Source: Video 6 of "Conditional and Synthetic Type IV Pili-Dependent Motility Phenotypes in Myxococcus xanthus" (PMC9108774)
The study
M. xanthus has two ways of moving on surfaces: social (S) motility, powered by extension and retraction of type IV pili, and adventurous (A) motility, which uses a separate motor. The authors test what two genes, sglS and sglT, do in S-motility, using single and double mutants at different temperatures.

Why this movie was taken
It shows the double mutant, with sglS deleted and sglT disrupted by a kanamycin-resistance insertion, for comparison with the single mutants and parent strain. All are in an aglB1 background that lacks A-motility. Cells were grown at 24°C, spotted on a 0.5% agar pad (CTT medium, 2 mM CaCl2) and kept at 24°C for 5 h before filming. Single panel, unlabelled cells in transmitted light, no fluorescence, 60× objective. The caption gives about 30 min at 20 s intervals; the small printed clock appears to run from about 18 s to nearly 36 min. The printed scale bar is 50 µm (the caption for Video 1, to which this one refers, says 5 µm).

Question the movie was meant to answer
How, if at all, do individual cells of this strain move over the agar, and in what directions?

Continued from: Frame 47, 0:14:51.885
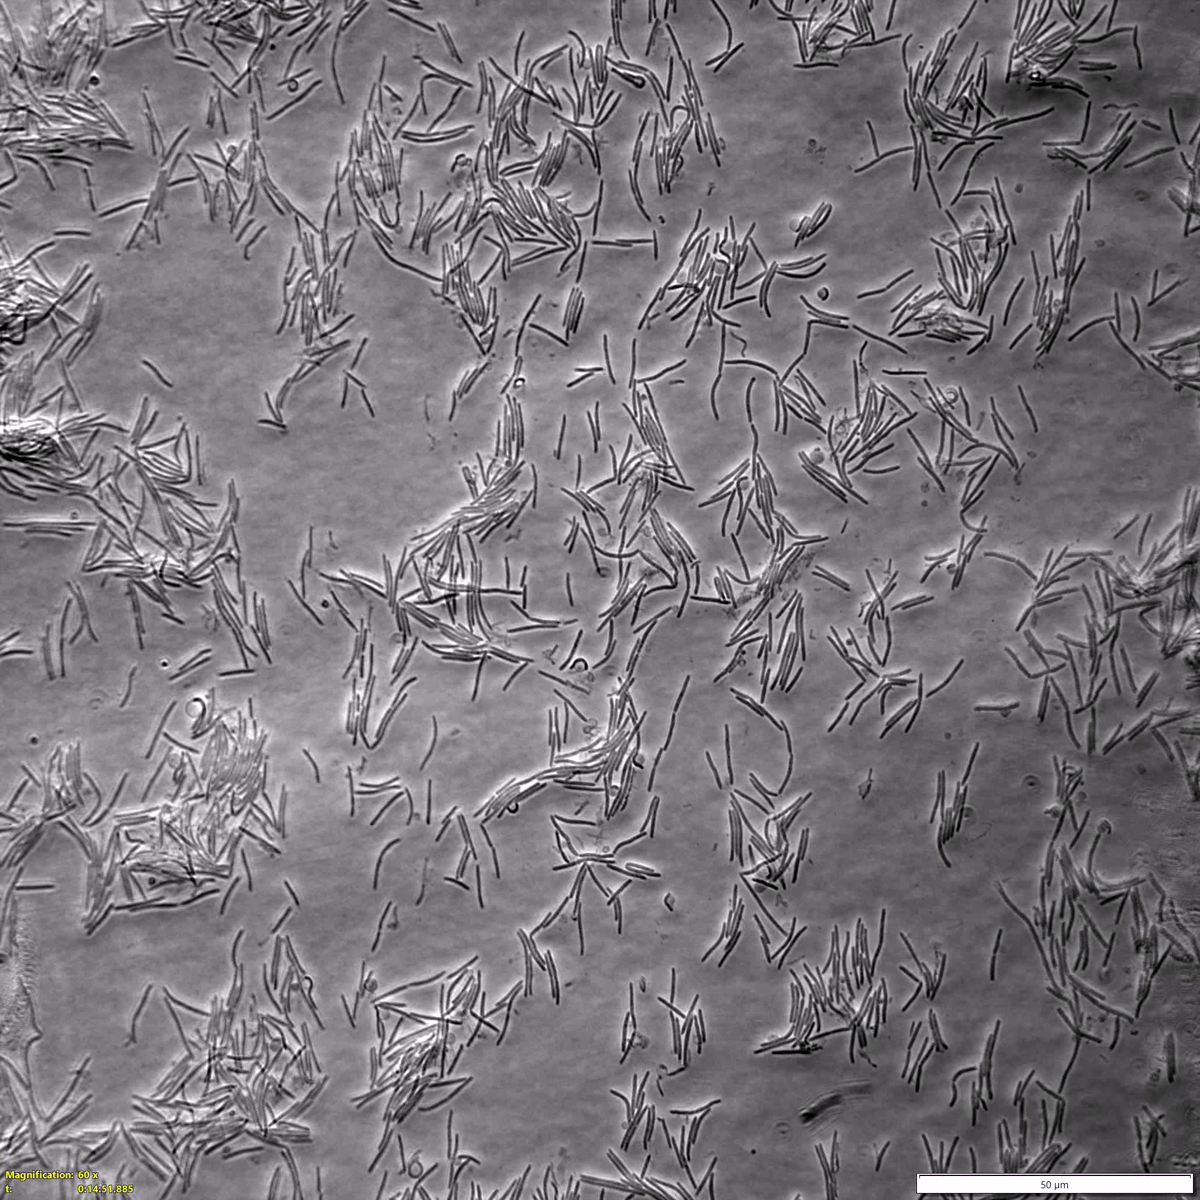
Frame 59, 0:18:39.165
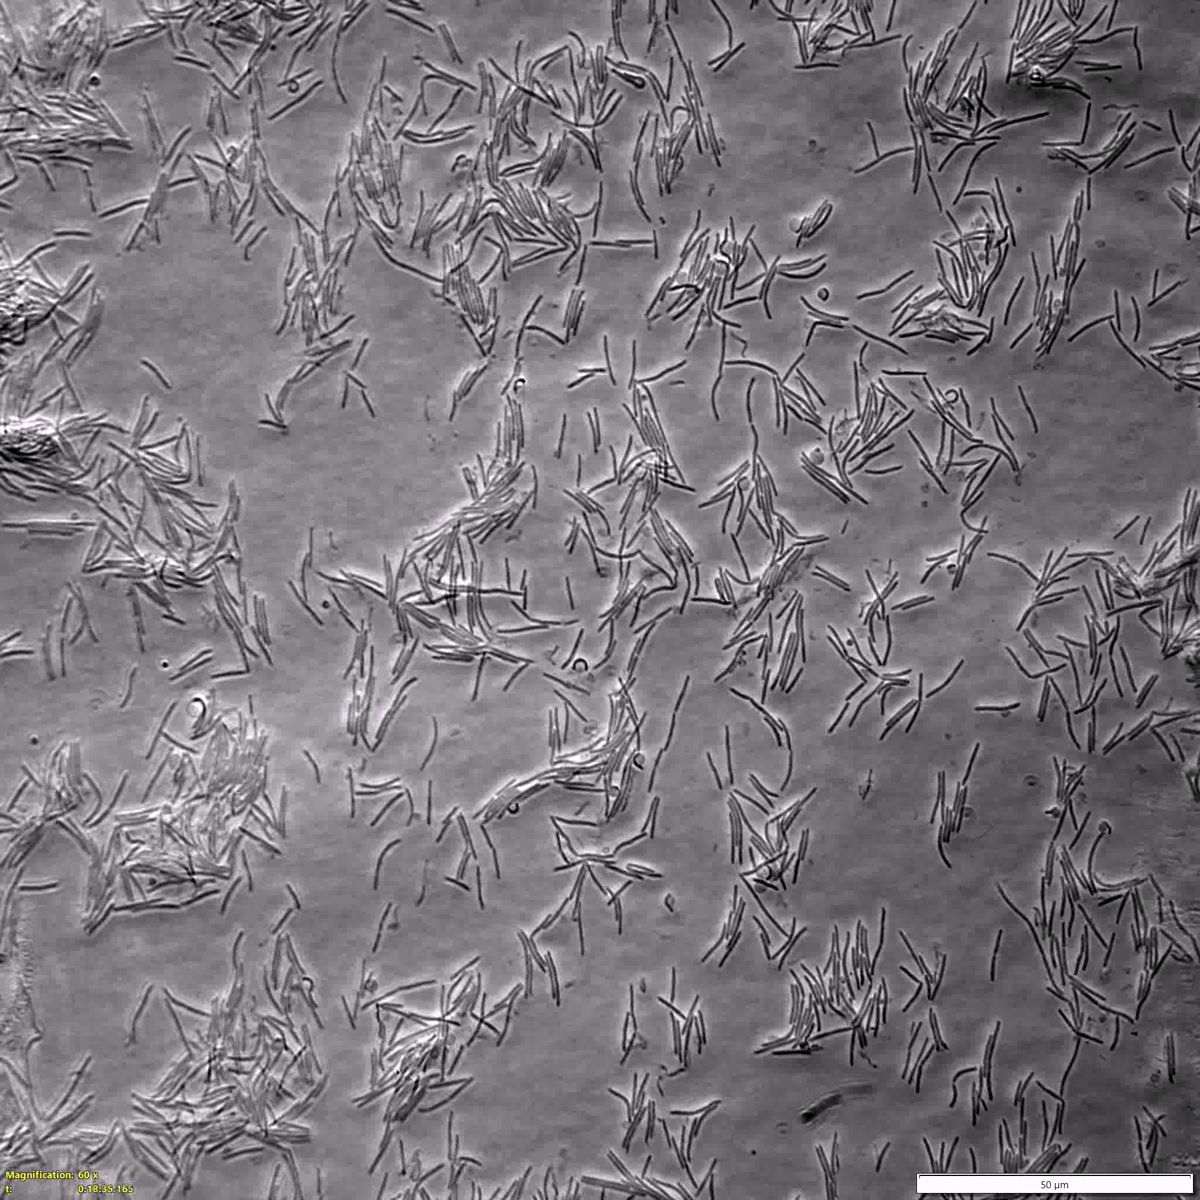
The sliding cell in the open chain now travels back the way it came, about 6 µm along its neighbour in under four minutes, and ends near its starting position. It has thus reversed over a full body length without net gain. On the edge of a group above centre, to the right, a rod draws about 4 µm in beside its neighbours and then slips partly out again. The rod above the topmost central group also goes out and returns. Almost all other double-mutant cells stay stalled.

A few other cells are losing integrity. In a chain right of that group, a sharply bent rod shortens and leaves pale bulges at its corner and far end, breaking contact with the next cell. A ring-shaped cell at the bottom of the lower-left groups loses its ring form. Damage to the wall, from light, autolysis or the strain's condition, is plausible.

General loss of energy is another possible cause of stillness, since pilus extension and retraction use ATP through PilB and PilT. But most rods keep a smooth outline, and the slides show that at least some cells can still generate force. Energy loss across the whole population is therefore a less likely sole explanation.

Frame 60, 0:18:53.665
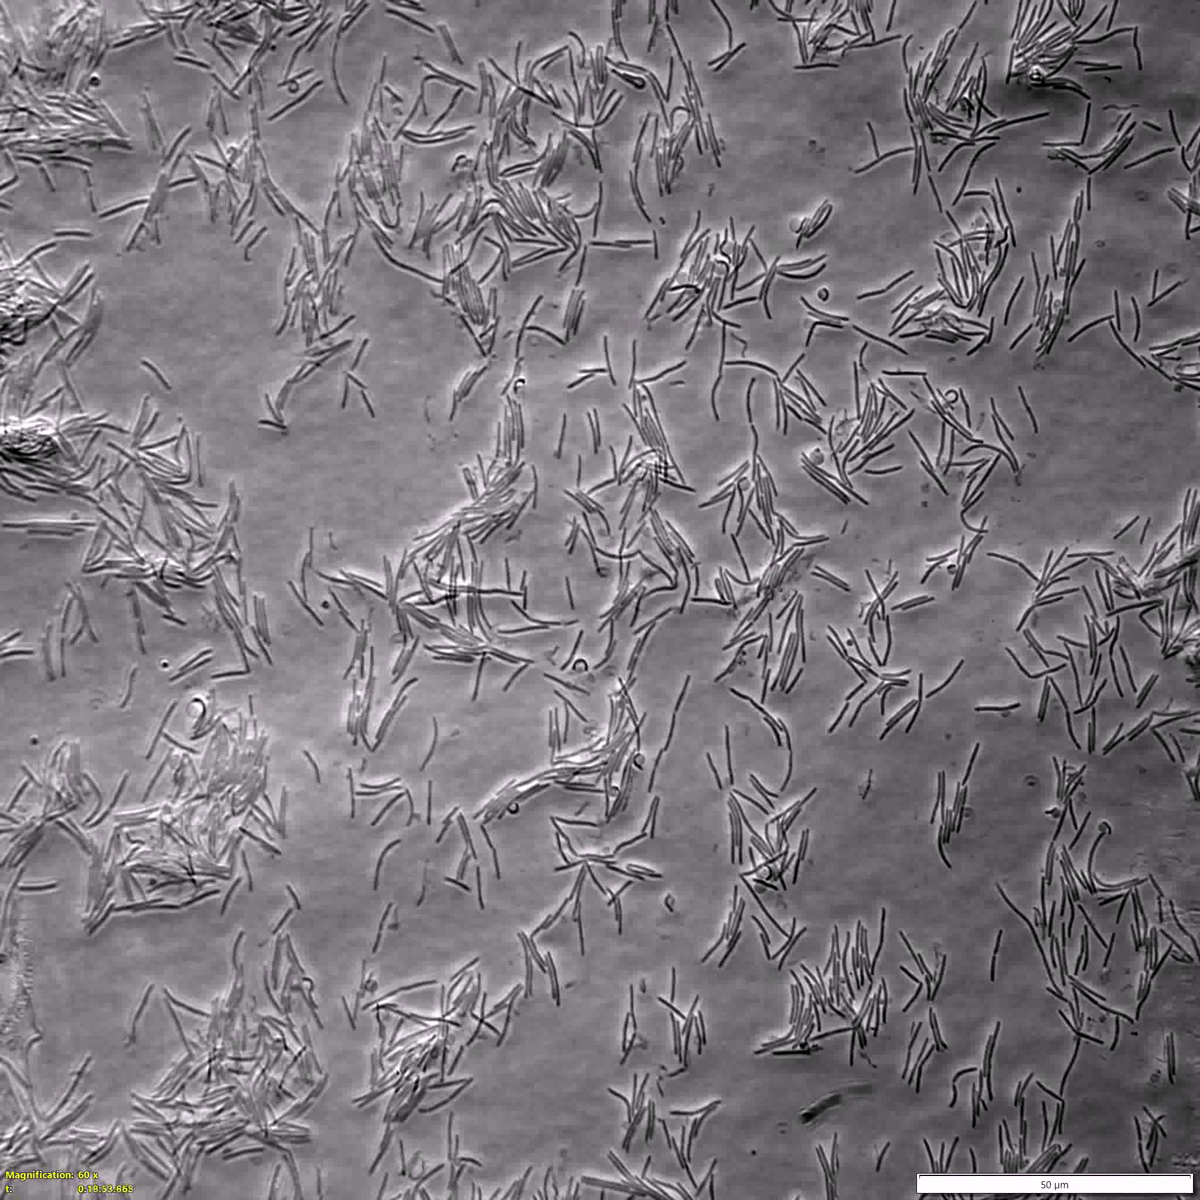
The double-mutant cells do not visibly move in these 15 seconds. Lone rods, crossed and pole-to-pole cells of the central group and splayed cells at its edges keep their places and angles, and the rounded bodies keep their shape, so no cell is seen bursting. Even the cell that has just slid along the open chain shows no clear displacement, so its shuttling includes slow phases or pauses.

The short interval strengthens the case that most rods are held down. A rod this size floating free in water should drift by micrometres and turn noticeably in this time through thermal motion alone, yet even isolated cells do neither. Contact with the agar, surface polymer or the thin fluid film probably pins them. In other work, wild-type M. xanthus pili stall only at about 150 piconewtons, and retractions without the PilT motor still occur but at about half that force (PMC13584747). Weak or infrequent pulls working against such adhesion could therefore leave most cells pinned and let only a few slip, though the movie measures neither force nor adhesion.

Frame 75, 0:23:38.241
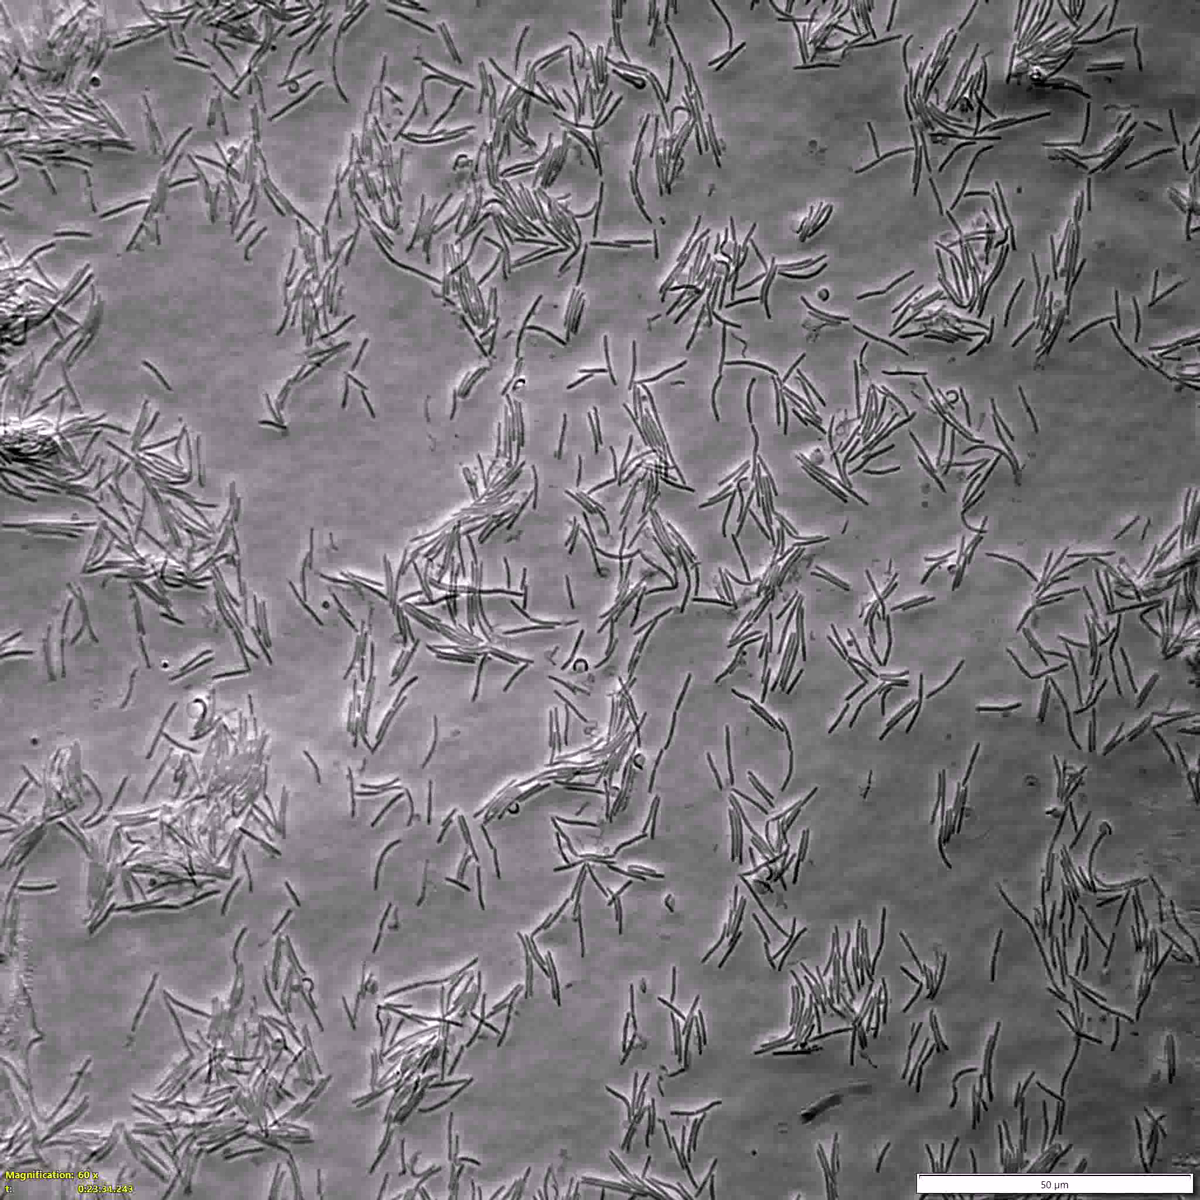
The clearest advance so far comes from rods on the outer edge of the group above centre, to the right: one slides inward along its neighbours, about 3 µm of it within roughly 40 seconds near 21:00, so that the group's trailing tip disappears and the cells come to lie side by side. The sliding rod in the open chain backs up about 5 µm in two minutes and then comes forward again. The long rod at the lower-left edge and the rod above the topmost central group have also begun new axial moves. Nearly every other double-mutant cell stays in place, and no stream enters open agar.

At the same time the sharply bent, leaking rod nearby collapses between about 20:50 and 22:40 into a ragged remnant with pale vesicles, which is most simply read as lysis.

In other work, exopolysaccharide both anchors pili and triggers their retraction (PMC12691611). Movements confined to cells beside neighbours would fit pili that occasionally find polymer on another cell, with either few pili or little polymer limiting the rest. The images cannot choose between these.

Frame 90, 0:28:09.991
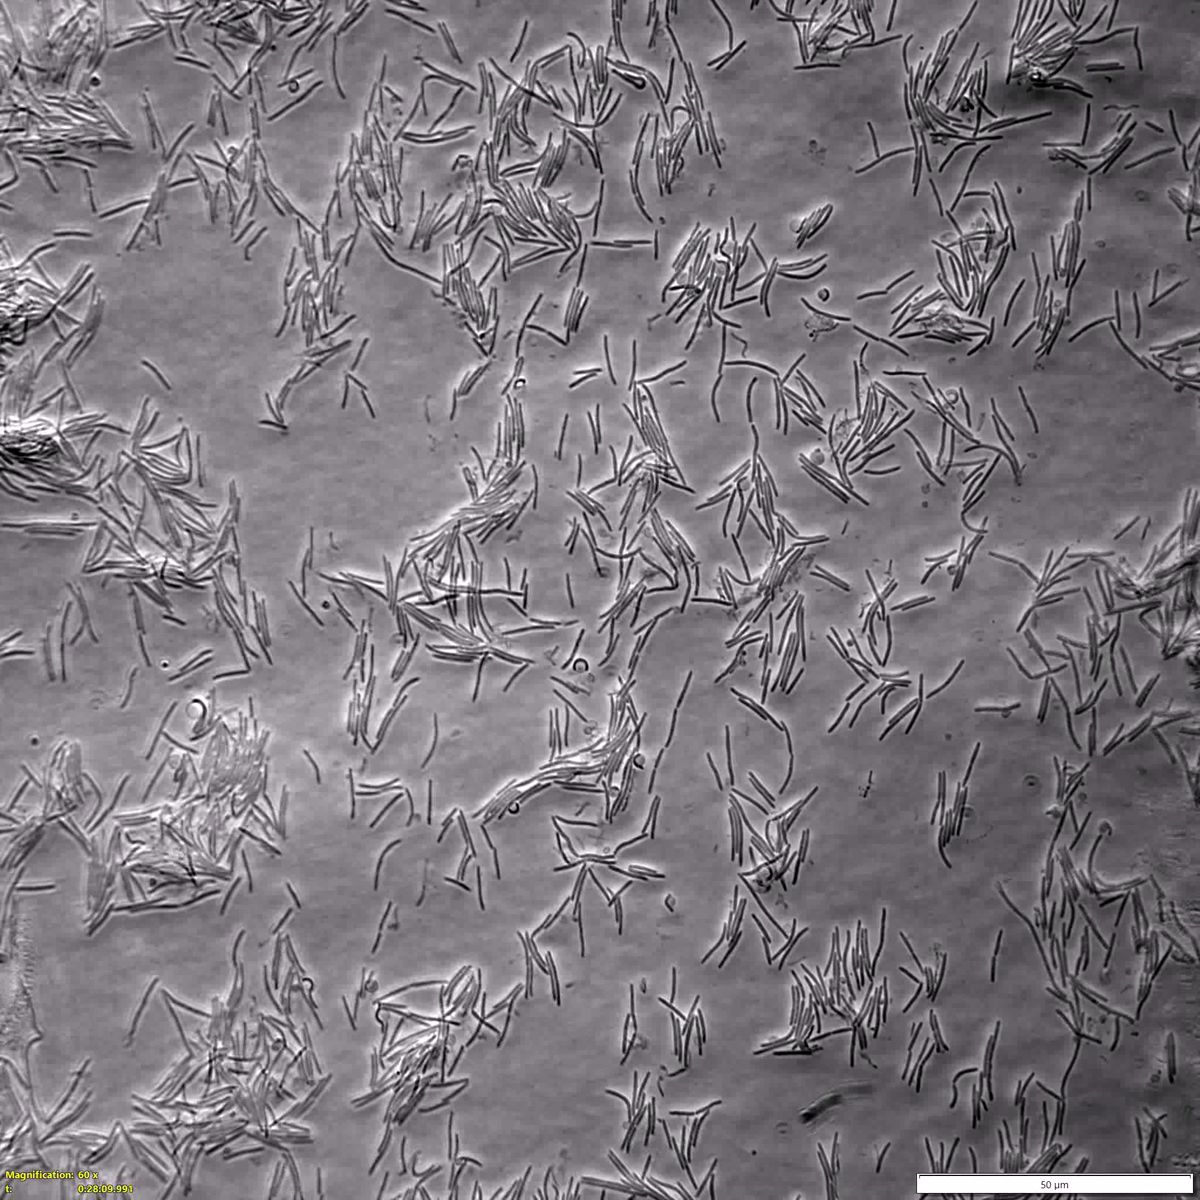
The few active double-mutant cells shuttle again while the rest stay stalled. The rod above the topmost central group makes its longest excursion: it travels about 6 µm outward in two to three minutes, leaving a gap of about 3 µm, and hovers there. The sliding rod in the open chain runs forward and returns about 4 µm. The long rod at the lower-left edge slides toward the cells ahead and backs away. At the edge of the group above centre, rods draw further in and stack side by side. The peaked pair on the neighbouring lower-left group was already peaked at the start and is little changed.

This is movement along the cell axis in both directions, by about one body length at most before it turns back. In other work, pilT mutants are immotile as single cells, whereas pilU mutants make rare, transient moves with negligible net displacement (PMC13584747). The pattern here resembles the latter, suggesting weak or infrequent retraction, though fewer pili could look the same.

Beside the ragged remnant, an adjacent rod has also given way to pale, swollen vesicles. At the lower-left edge another rod is bending into a hook around a rounded body. The sglT insertion could also silence genes downstream, so complementation is needed to assign the defect to SglT itself.

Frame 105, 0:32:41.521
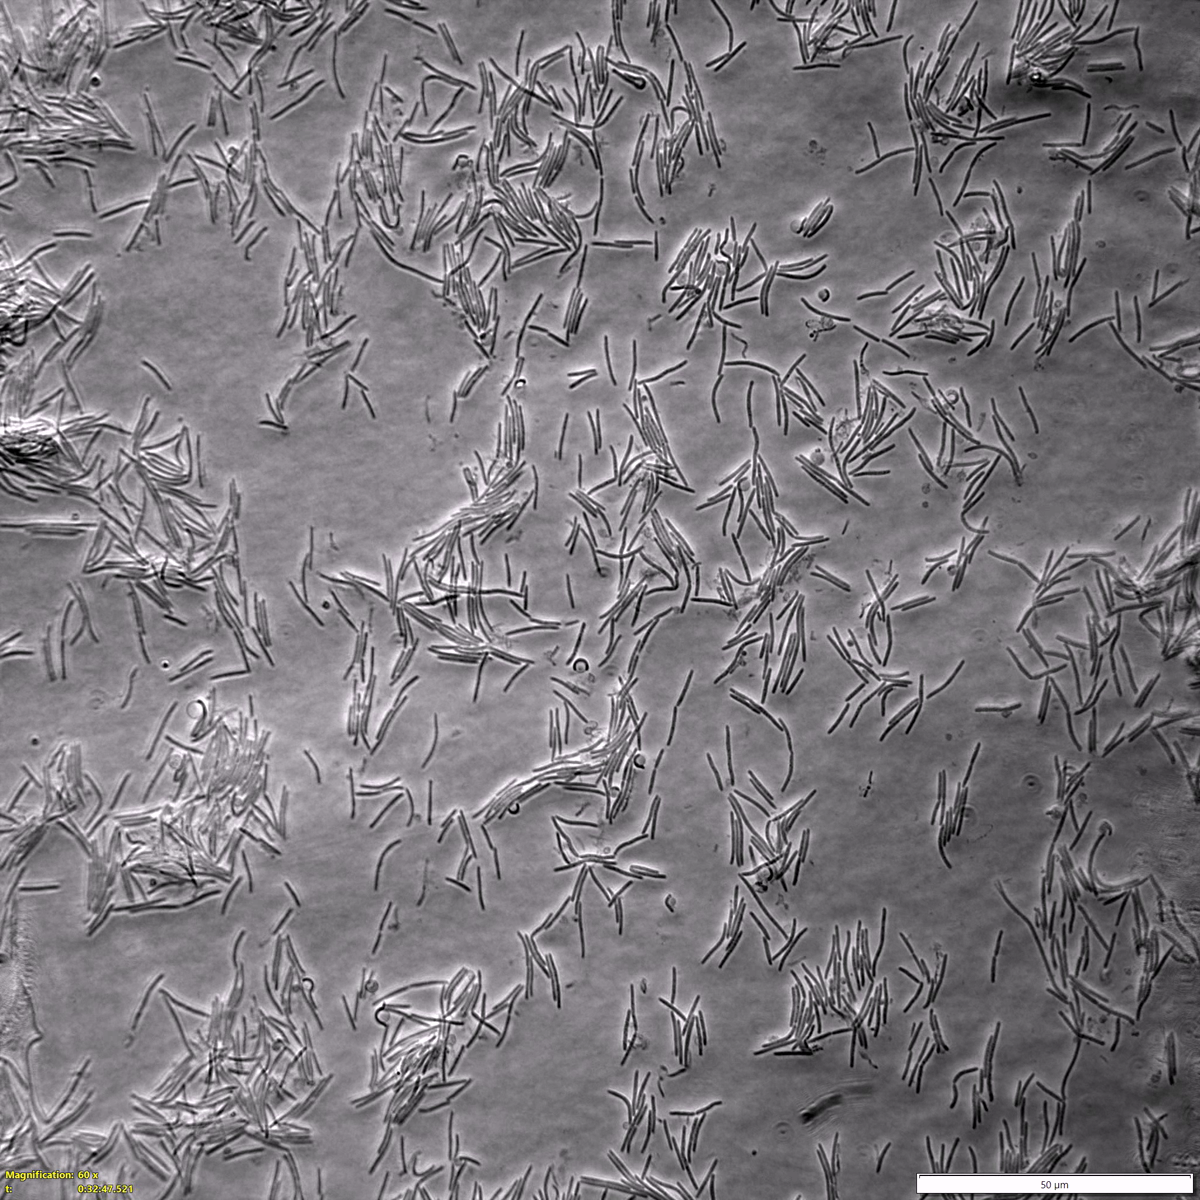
The double mutant still makes no sustained runs through another four and a half minutes. The rod that had ventured out above the topmost central group slides about 5 µm back toward it between roughly 29:40 and 31:00. At the group above centre, a rod on the outer edge moves some 5-6 µm outward and then back inward along its neighbours. The sliding rod in the open chain backs up by a further micrometre or two. Almost every other cell keeps its position and angle.

The movers are scattered across the field, each beside or just off other cells, so a locally wetter patch of agar is a poor explanation. Genetically identical neighbours stay fixed while one cell slides, which points to differences between cells in working pili, available polymer or adhesion. Turning back after about a body length explains why even these cells gain so little ground.

The hooked rod on the left of the lower-left group curls more tightly round a rounded body. This is deformation without travel, probably from a failing wall, and should not be counted as weak motility.

